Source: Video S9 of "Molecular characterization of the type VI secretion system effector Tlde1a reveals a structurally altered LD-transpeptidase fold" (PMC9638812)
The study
Tlde1a is a Salmonella Typhimurium protein that acts on peptidoglycan, the bacterial cell wall. The authors study its crystal structure, change single amino acids, and test each variant in Escherichia coli and on purified peptidoglycan.

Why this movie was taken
It is one of a set of ten, covering wild-type Tlde1a, a catalytic mutant (C131A) and eight other point mutants. Here E. coli carry the plasmid pBRA SP-Tlde1a G130Q (glycine 130 changed to glutamine), with a signal peptide that sends the protein to the periplasm. Cells were pre-grown with glucose (expression repressed), then spotted on an LB-agarose pad with 0.2% L-arabinose (expression induced) plus streptomycin. Single panel, greyscale, 63x phase objective; no fluorescent marker is described. One image every 15 min at 30 °C for 17 h; printed clock in hours:minutes, 00:00 to 17:00. Scale bar 5 µm. The exact E. coli strain is not stated for the time-lapse (DH5α was used in the plate assays).

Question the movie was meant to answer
How do cells producing this variant grow, divide and look over time after induction?

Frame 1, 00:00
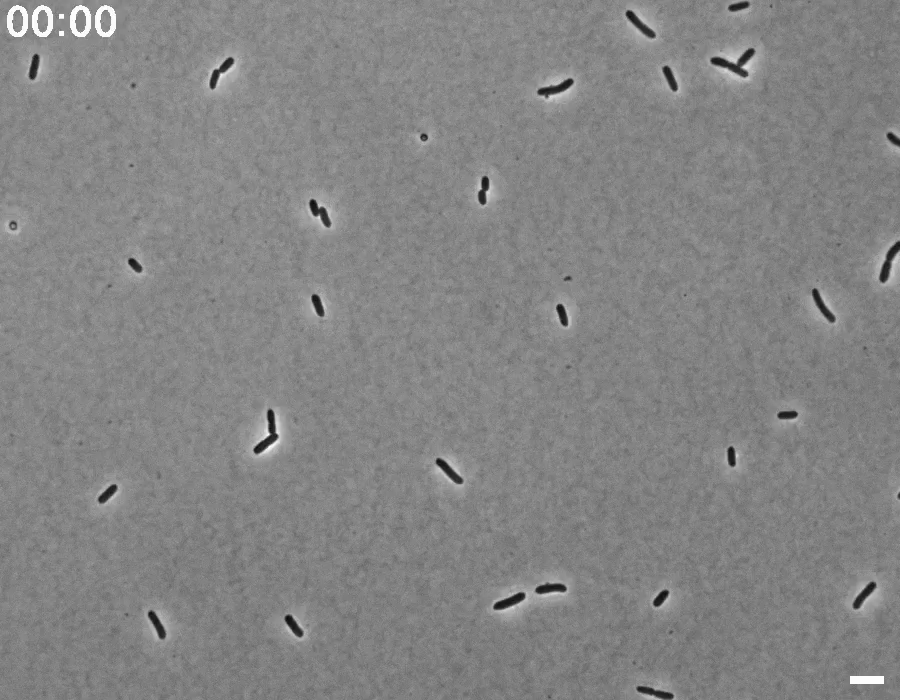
These E. coli keep their rod shape through a thin peptidoglycan sacculus, a mesh of glycan strands crosslinked by short peptides that holds turgor. To grow, they insert new material along the side wall, and to divide, they build septal wall at midcell, so cutting and crosslinking must stay balanced. Tlde1a disturbs that balance from the periplasm. Earlier work describes it as an L,D-transpeptidase-like enzyme whose catalytic cysteine (C131) trims the stem tetrapeptides and can exchange their terminal D-alanine for other D-amino acids, depriving the cell of normal crosslinking substrates. Glycine 130 sits next to that cysteine, so a bulkier glutamine could plausibly disturb the active site. The movie asks whether the variant still harms the wall: a toxic enzyme should cause swelling, failed division or lysis, and an inactive one should permit ordinary microcolonies.

At the start, the cells look healthy, as expected if glucose has kept the promoter repressed and arabinose has only just reached them. They are scattered, smooth-sided rods, mostly about 2.5–6 µm long, and uniformly phase-dark, meaning dense, intact cytoplasm. Several are end-to-end pairs or constricted at the middle, so the population was dividing when spotted. I see no clear swelling or emptied rods, though growth itself cannot be judged from one frame.

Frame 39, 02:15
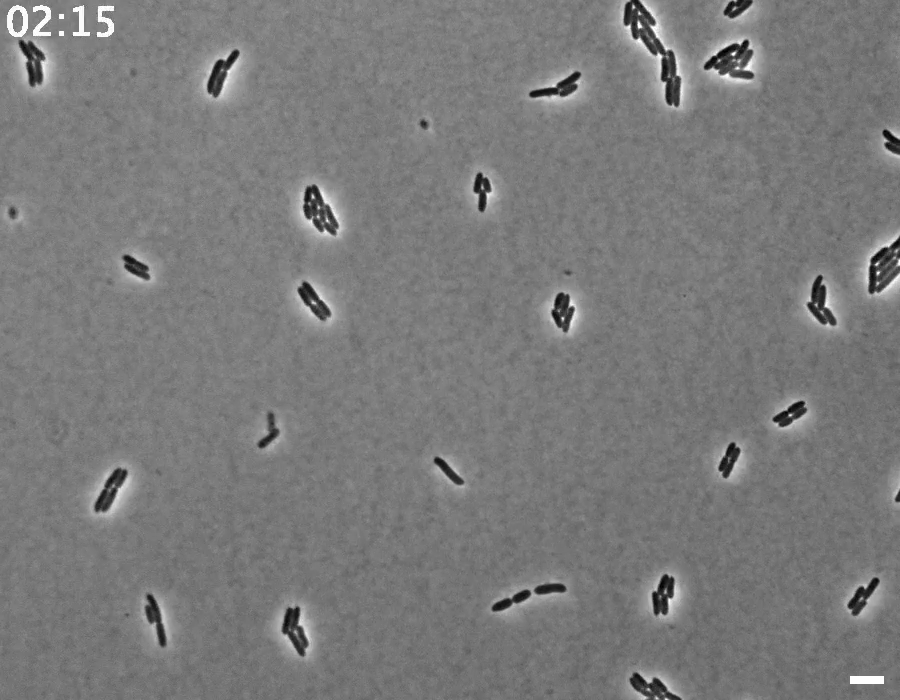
Most of these E. coli are growing and dividing normally, so side-wall synthesis and septation still work together two hours into arabinose exposure. After a slow first half hour, most single rods split between about 00:45 and 01:15, and many now form groups of four: two divisions in 2 h 15 min, while group area roughly triples. Daughters separate fully, slide alongside each other and keep a normal width and dense cytoplasm. Either G130Q has lost much of its toxicity or too little has accumulated in the periplasm; this interval cannot separate the two, because the wild-type enzyme in the same study also lets cells multiply normally this long.

A minority behave differently, so the healthy look at 00:00 did not mean every cell could grow. One long rod neither elongates nor divides, and a short chain completes one division but then barely grows. A curved rod elongates, separates into two by 01:15 and then cuts off a short, paler daughter at 02:00. In a V-shaped pair, both cells shorten from the first half hour and fade gradually, one faster, suggesting lost turgor and cytoplasm. Effector damage is possible, but prior injury or streptomycin acting on plasmid-free cells is at least as likely: similar dense, nongrowing rods occur in the study's population carrying the catalytic mutant C131A.

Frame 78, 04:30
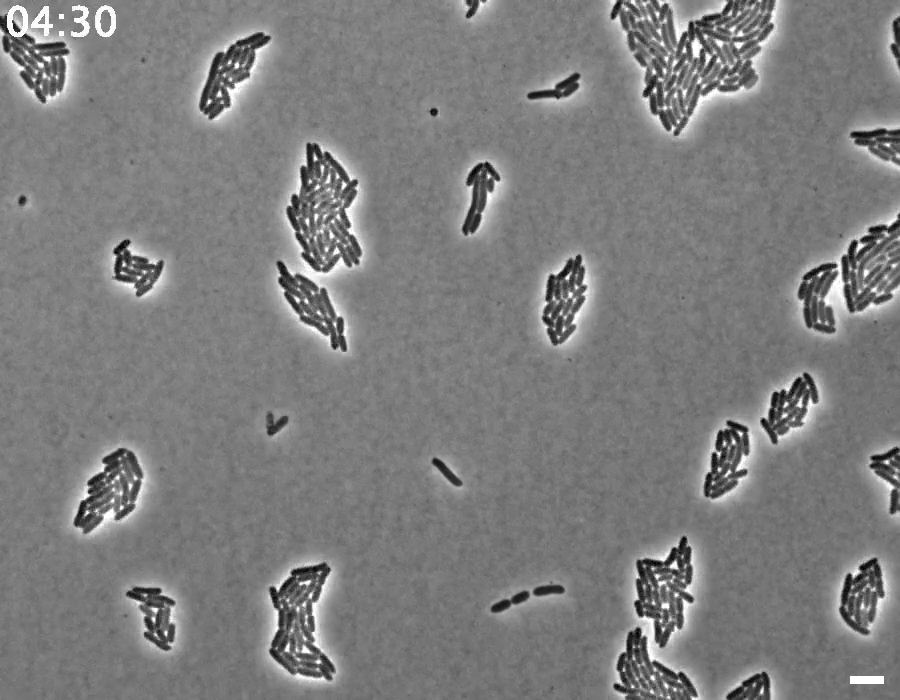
These E. coli keep growing exponentially more than four hours into arabinose exposure, so their wall synthesis still keeps pace with growth and division. Groups of four become microcolonies of roughly 14–20 cells, about two doublings in 2 h 15 min, with no obvious slowing. Daughters push past one another and buckle into side-by-side sheets, while nearly all remain separate, normal-width rods. Much of the interior paling is probably a phase-contrast crowding effect rather than lysis.

This favours reduced G130Q toxicity, although the movie does not show how much protein is made: with wild-type Tlde1a in the same study, colonies have almost stopped expanding by now and their cells are thick and partly emptied. Damage is not absent here, however. At the edge of the largest colony, a dense rod divides at about 03:30 and one daughter is pale by 03:45, then broad and rounded by 04:30, as expected if its wall has weakened. A second cell in that colony is pale and already about 1.8 µm wide, against about 1.2 µm for single rods. These cells belong to dividing lineages, so residual enzyme activity is possible, though two cells prove nothing.

The long rod and short chain remain arrested but dense, and the V-shaped pair stays pale. The curved rod's three descendants have stopped multiplying as well, two dense and the short one paler, so the nongrowing minority includes a lineage that first grew; none bursts.

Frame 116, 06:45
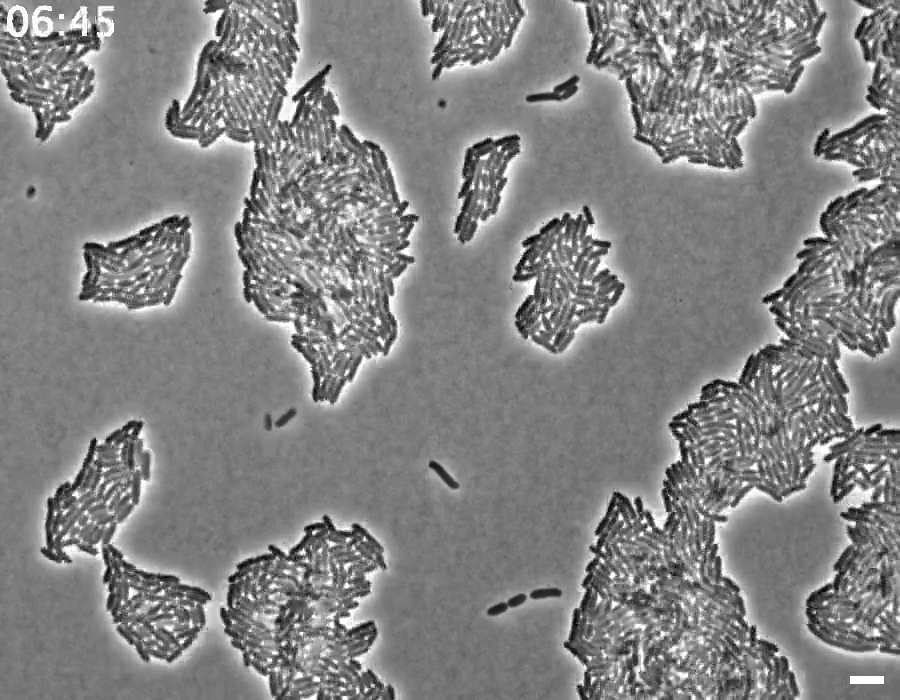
These E. coli still build wall and divide at close to their earlier rate, now almost seven hours into arabinose exposure. Mid-sized microcolonies grow about fourfold, or roughly two doublings, and their outer cells remain separate, dense rods of normal width. This further supports weak toxicity of G130Q, though the movie still cannot separate lost activity from low protein levels.

A few interior cells do lose their shape. The broad cell in the largest colony swells into a pale spindle, probably 2.5–3 µm wide, by 05:15–06:00, before overlap hides it; another pale, overly wide cell lies in the tall fused colony nearby. They look like wall failure under turgor, but crowding also lightens cells and could blur neighbours together.

Growth is now shaped by crowding. Neighbouring colonies meet and fuse, and from about 05:30–06:00 the largest develop dark, tangled interiors while small ones stay flat. Cells there are probably being squeezed into a second layer: as inner rods elongate, compression builds until some tip or slide over others. Overlap blurs outlines, so scattered lysis inside could be missed.

One small colony lags, with some seven cells becoming perhaps 20–25, so growth varies among lineages. The long rod, short chain and three-cell group remain arrested. The V-shaped pair has come apart, and its shorter member has faded further, consistent with continued loss of contents.

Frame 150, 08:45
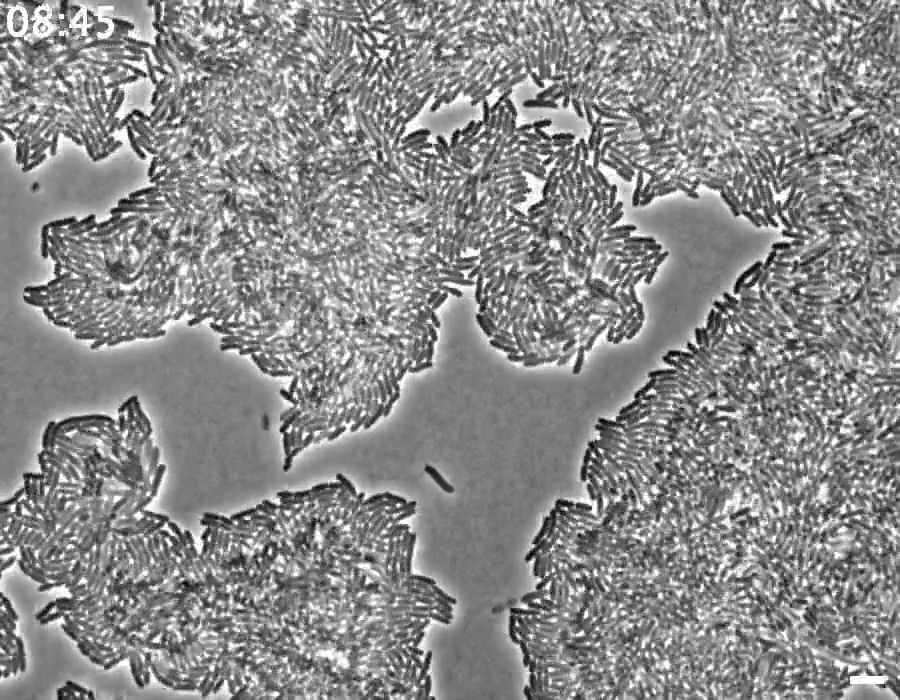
These E. coli keep elongating and dividing almost nine hours into arabinose exposure, and the remaining space now limits them more than any visible wall damage. Separate microcolonies push into one another and fuse into near-continuous sheets. The isolated round colony nearly doubles its area in the first hour, and by about 08:00 it too has dark overlapping patches, so area now underestimates cell number. Cells at the open edges remain narrow, dense, separate rods, again favouring weak G130Q toxicity at whatever level it is expressed. The lagging colony also expands substantially before merging, so its lineage was slower or delayed rather than permanently arrested.

The arrested short chain changes fate. An advancing colony touches the cell at its near end at about 07:45, yet that cell stays dense. The two far cells, still a few micrometres from the front, are the ones that fail: together they shorten from about 7 to 5 µm by 08:00, then pale until only a faint remnant is left at 08:45. Sudden shortening followed by fading suggests that turgor was lost first and cytoplasm leaked afterwards. Direct contact did not cause it; local change near the growing colony or coincidence could, and a link to Tlde1a is unproven. The long rod stays dense, showing that arrest does not lead promptly to lysis.

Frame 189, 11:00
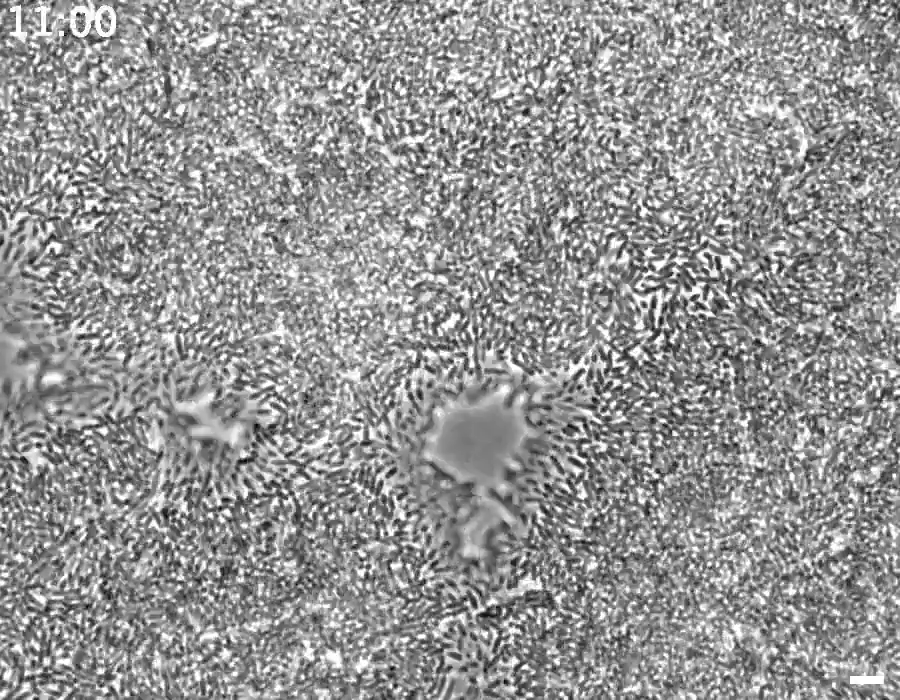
These E. coli continue to grow eleven hours into arabinose exposure, turning the fused colonies into a nearly continuous, multilayered lawn. Fronts close on the bare pad from all sides: the network of channels pinches into separate pockets by about 09:45, and only a few small ones remain by 11:00. Rods at these margins stay separate, dense and of normal width at 10:30, so most lineages still maintain their walls, again favouring weak G130Q toxicity.

Away from the pockets, cells now look short or dot-like. Many are probably tilted or upright in stacked layers, forced up as lateral space runs out; truly shorter cells from nutrient limitation are also possible. The focal plane shifts at 10:00–10:15 and again at 11:00, probably into the stacked cells, so the blurred pocket rims should not be read as lysis, and scattered deaths inside could be hidden.

The front reaches one end of the long arrested rod at about 09:45 and tilts it. A dense rod at the same place remains on the pocket's rim until 10:45, so being touched by neighbours does not make it pale; its later fate is lost in the blur.

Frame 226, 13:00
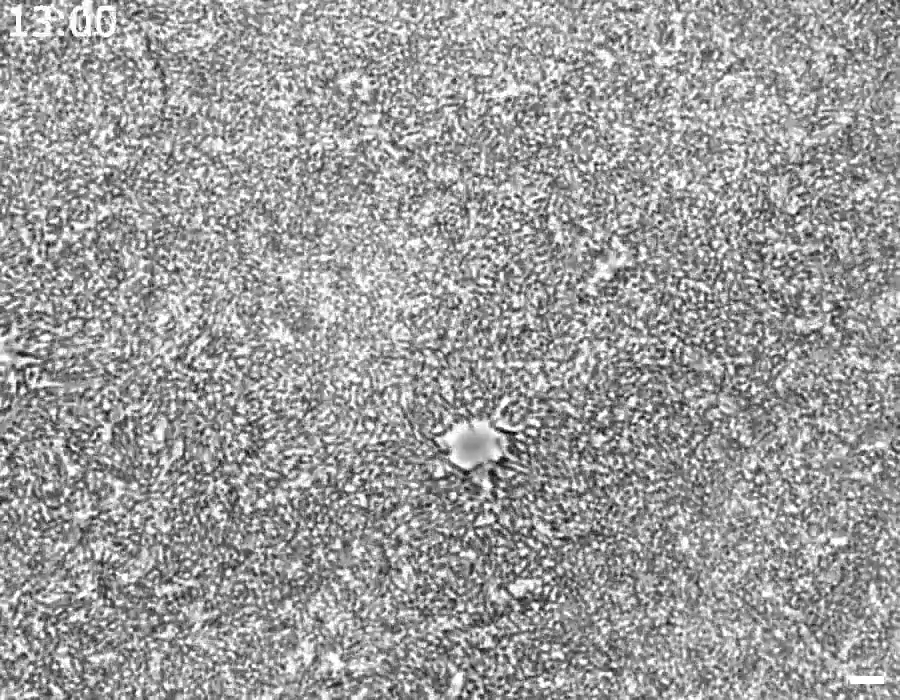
These E. coli are still adding cells thirteen hours into arabinose exposure, but they now spread slowly, filling the last gaps in a lawn that is otherwise closed. A small pocket beside the central one fills between about 11:30 and 12:15, one at the edge of the field is nearly gone by 13:00, and the narrow lobe of the central pocket fills by about 12:45. The central pocket itself shrinks to about 8 µm across, less than a third of its area, its rim advancing roughly 3 µm in two hours. Cells behind the rim are probably growing upward as well as inward, while nutrients and oxygen run down; the movie cannot apportion these causes.

Many rods point into the pocket, as expected if pressure from behind pushes them toward free space. When the rim comes into focus at 12:15, its cells are dense, separate rods without obvious swelling, supporting the reading that the earlier blur was not lysis. Elsewhere, stacking hides individual cells, so neither growth rate nor scattered death can be judged, and further evidence about G130Q toxicity is limited.

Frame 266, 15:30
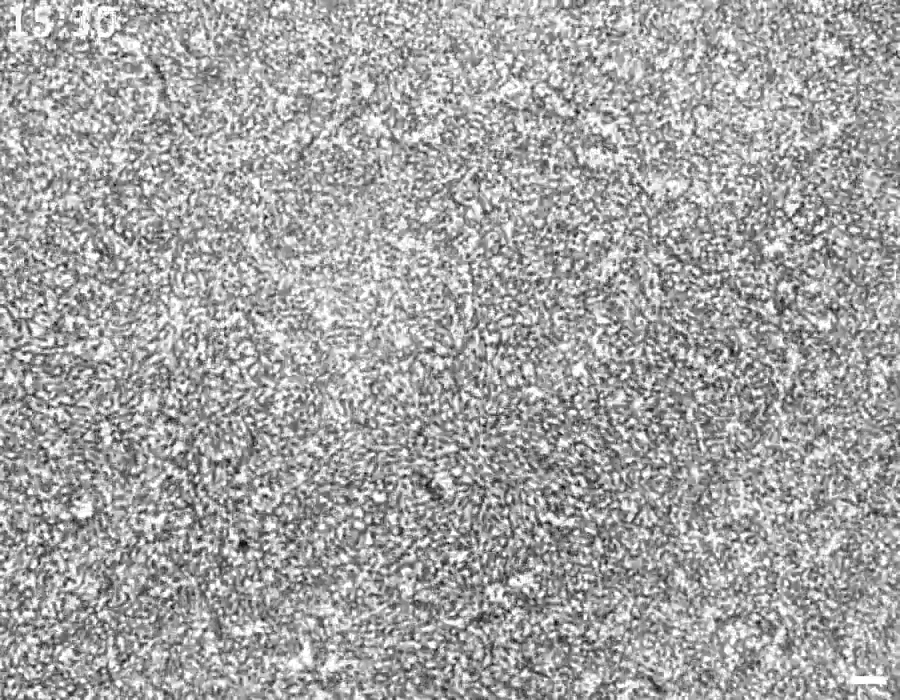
These E. coli finish closing the lawn, with enough growth pressure left to fill the last central pocket. It narrows from about 9 µm across to roughly 4 µm by 13:45, is reduced to small slits at 14:15, and is gone by 14:45. The rim covers the remaining 4 µm or so in about an hour and a half, no slower than before, so the slow spreading I described does not show that growth was shutting down. Cells riding over the rim, as well as division at it, could contribute to closure.

After closure, the lawn's texture keeps reshuffling without a clear trend, so continued upward growth and stationary phase cannot be told apart. A pale streak about 7 µm long persists from 13:00 to 15:00 and is barely visible at 15:30. It could be an emptied or swollen cell, or just a gap between layers. With no widespread clearing visible, the lawn remains compatible with weak G130Q toxicity, but stacking makes this weak evidence.

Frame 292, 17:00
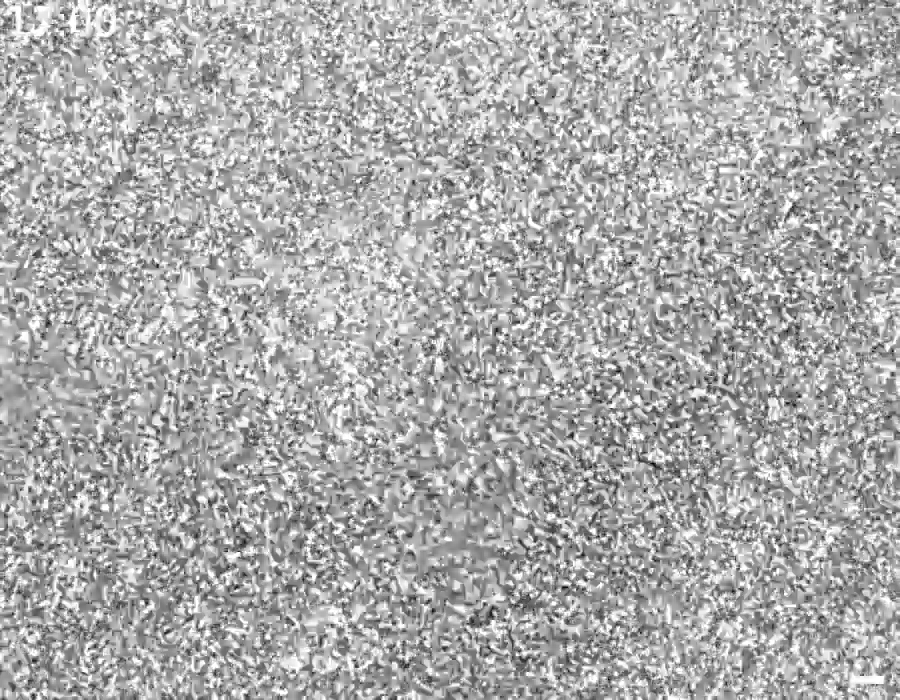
The E. coli lawn shows no clear growth, clearing or collapse in the last hour and a half, seventeen hours into arabinose exposure. Several landmarks, including a compact dark spot and a nearby pale patch, hold their positions through most of the interval. They fade at 16:00 and return at 16:15, as expected from a focus change, so the reshuffling I described earlier probably owes much to focal plane rather than cell movement. The packed cells seem laterally locked in place, but slow upward growth and stationary phase would both look like this. The smeared patches at 17:00 are compression, not lysis.

The useful evidence therefore remains the early microcolonies and open margins, where most cells kept a normal shape and divided repeatedly and only a few swelled or paled. In the same study, cells making wild-type Tlde1a stop expanding, swell and largely lyse by this time, whereas those making C131A close into a lawn like this one. G130Q thus behaves like an enzyme with little toxicity, probably because the glutamine disturbs the site beside C131. Low expression, poor export or misfolding could give the same result; protein levels are needed to decide.

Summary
E. coli hold their rod shape with a crosslinked peptidoglycan wall, and growth requires cutting, insertion and crosslinking to stay balanced. Active Tlde1, from other work, upsets this balance in the periplasm by trimming or exchanging wall peptides (PMC9635880). Here, with G130Q expression induced, most cells kept that balance. Scattered dense rods (00:00) formed groups of about four by 02:15, microcolonies of roughly 14–20 by 04:30, and many grew about fourfold more by 06:45, typically one doubling every 65–70 minutes. Daughters separated and kept a normal width.

From about 05:30–06:00, crowding probably pushed cells in the largest colonies into a second layer. Colonies fused into sheets by 08:45 and a nearly closed lawn by 11:00; the last central pocket closed by 14:45. From 15:30 to 17:00 the lawn showed no clear growth or collapse. A minority departed from this: one rod and a pair never divided, two other groups divided once or twice and then stopped, and a few cells inside growing colonies turned pale and broad between about 03:45 and 06:00.

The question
The movie answers this largely. Most cells grow exponentially, divide completely and remain normal-width, dense rods, without widespread swelling, filamentation or lysis. The evidence is strongest from 02:15 to 06:45, when individual cells are distinct, with support from the open margins at 08:45. After about 11:00, stacking hides individual cells, so the lawn at 13:00 and 17:00 says little about late damage.

The study's control movies sharpen this. Cells making wild-type Tlde1a also multiply until about 02:15, but expansion then slows; by 04:30 they are thick and partly emptied, and they later swell and lyse. Cells making catalytically dead C131A double about every 70 minutes at their fastest, much as here, and form a lawn. G130Q therefore resembles C131A, probably because glutamine disturbs the site beside C131. Low expression, poor export or misfolding, or slight residual activity, cannot be excluded without protein levels and counts of swollen cells.

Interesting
One rod about 6 µm long neither grows nor divides, yet stays dense even after the lawn touches it at about 09:45, probably until at least 10:45. Its arrest is clear; the cause is not. Similar dense, arrested rods appear with C131A, so active enzyme is not required: dormancy, injury, or plasmid loss with streptomycin are likelier. A plasmid reporter, a membrane-potential dye and transfer to antibiotic-free, glucose medium would help separate these.

In a short arrested chain, two cells shorten abruptly from about 7 to 5 µm combined at 08:00 and then fade, while the neighbour that the colony actually touches stays dense. Turgor loss before leakage is likely, and direct contact is not the trigger. Propidium iodide, and many arrested cells near and far from colonies, including C131A, would test whether nearby growth matters.

A few cells swell within otherwise healthy lineages: one daughter pales within about 15 minutes of dividing and rounds up, and another becomes a pale spindle probably 2.5–3 µm wide. This could be residual G130Q activity, but occasional pale, slightly broad cells also occur with C131A. Counting such cells per division across the variants could reveal a weak effect that colony growth hides.

Large colonies develop dark, tangled interiors while smaller ones remain flat, suggesting that layering begins when compression exceeds adhesion to the pad. I am fairly confident of stacking, less of its trigger. Confocal stacks of fluorescent cells on pads of different stiffness could test this.

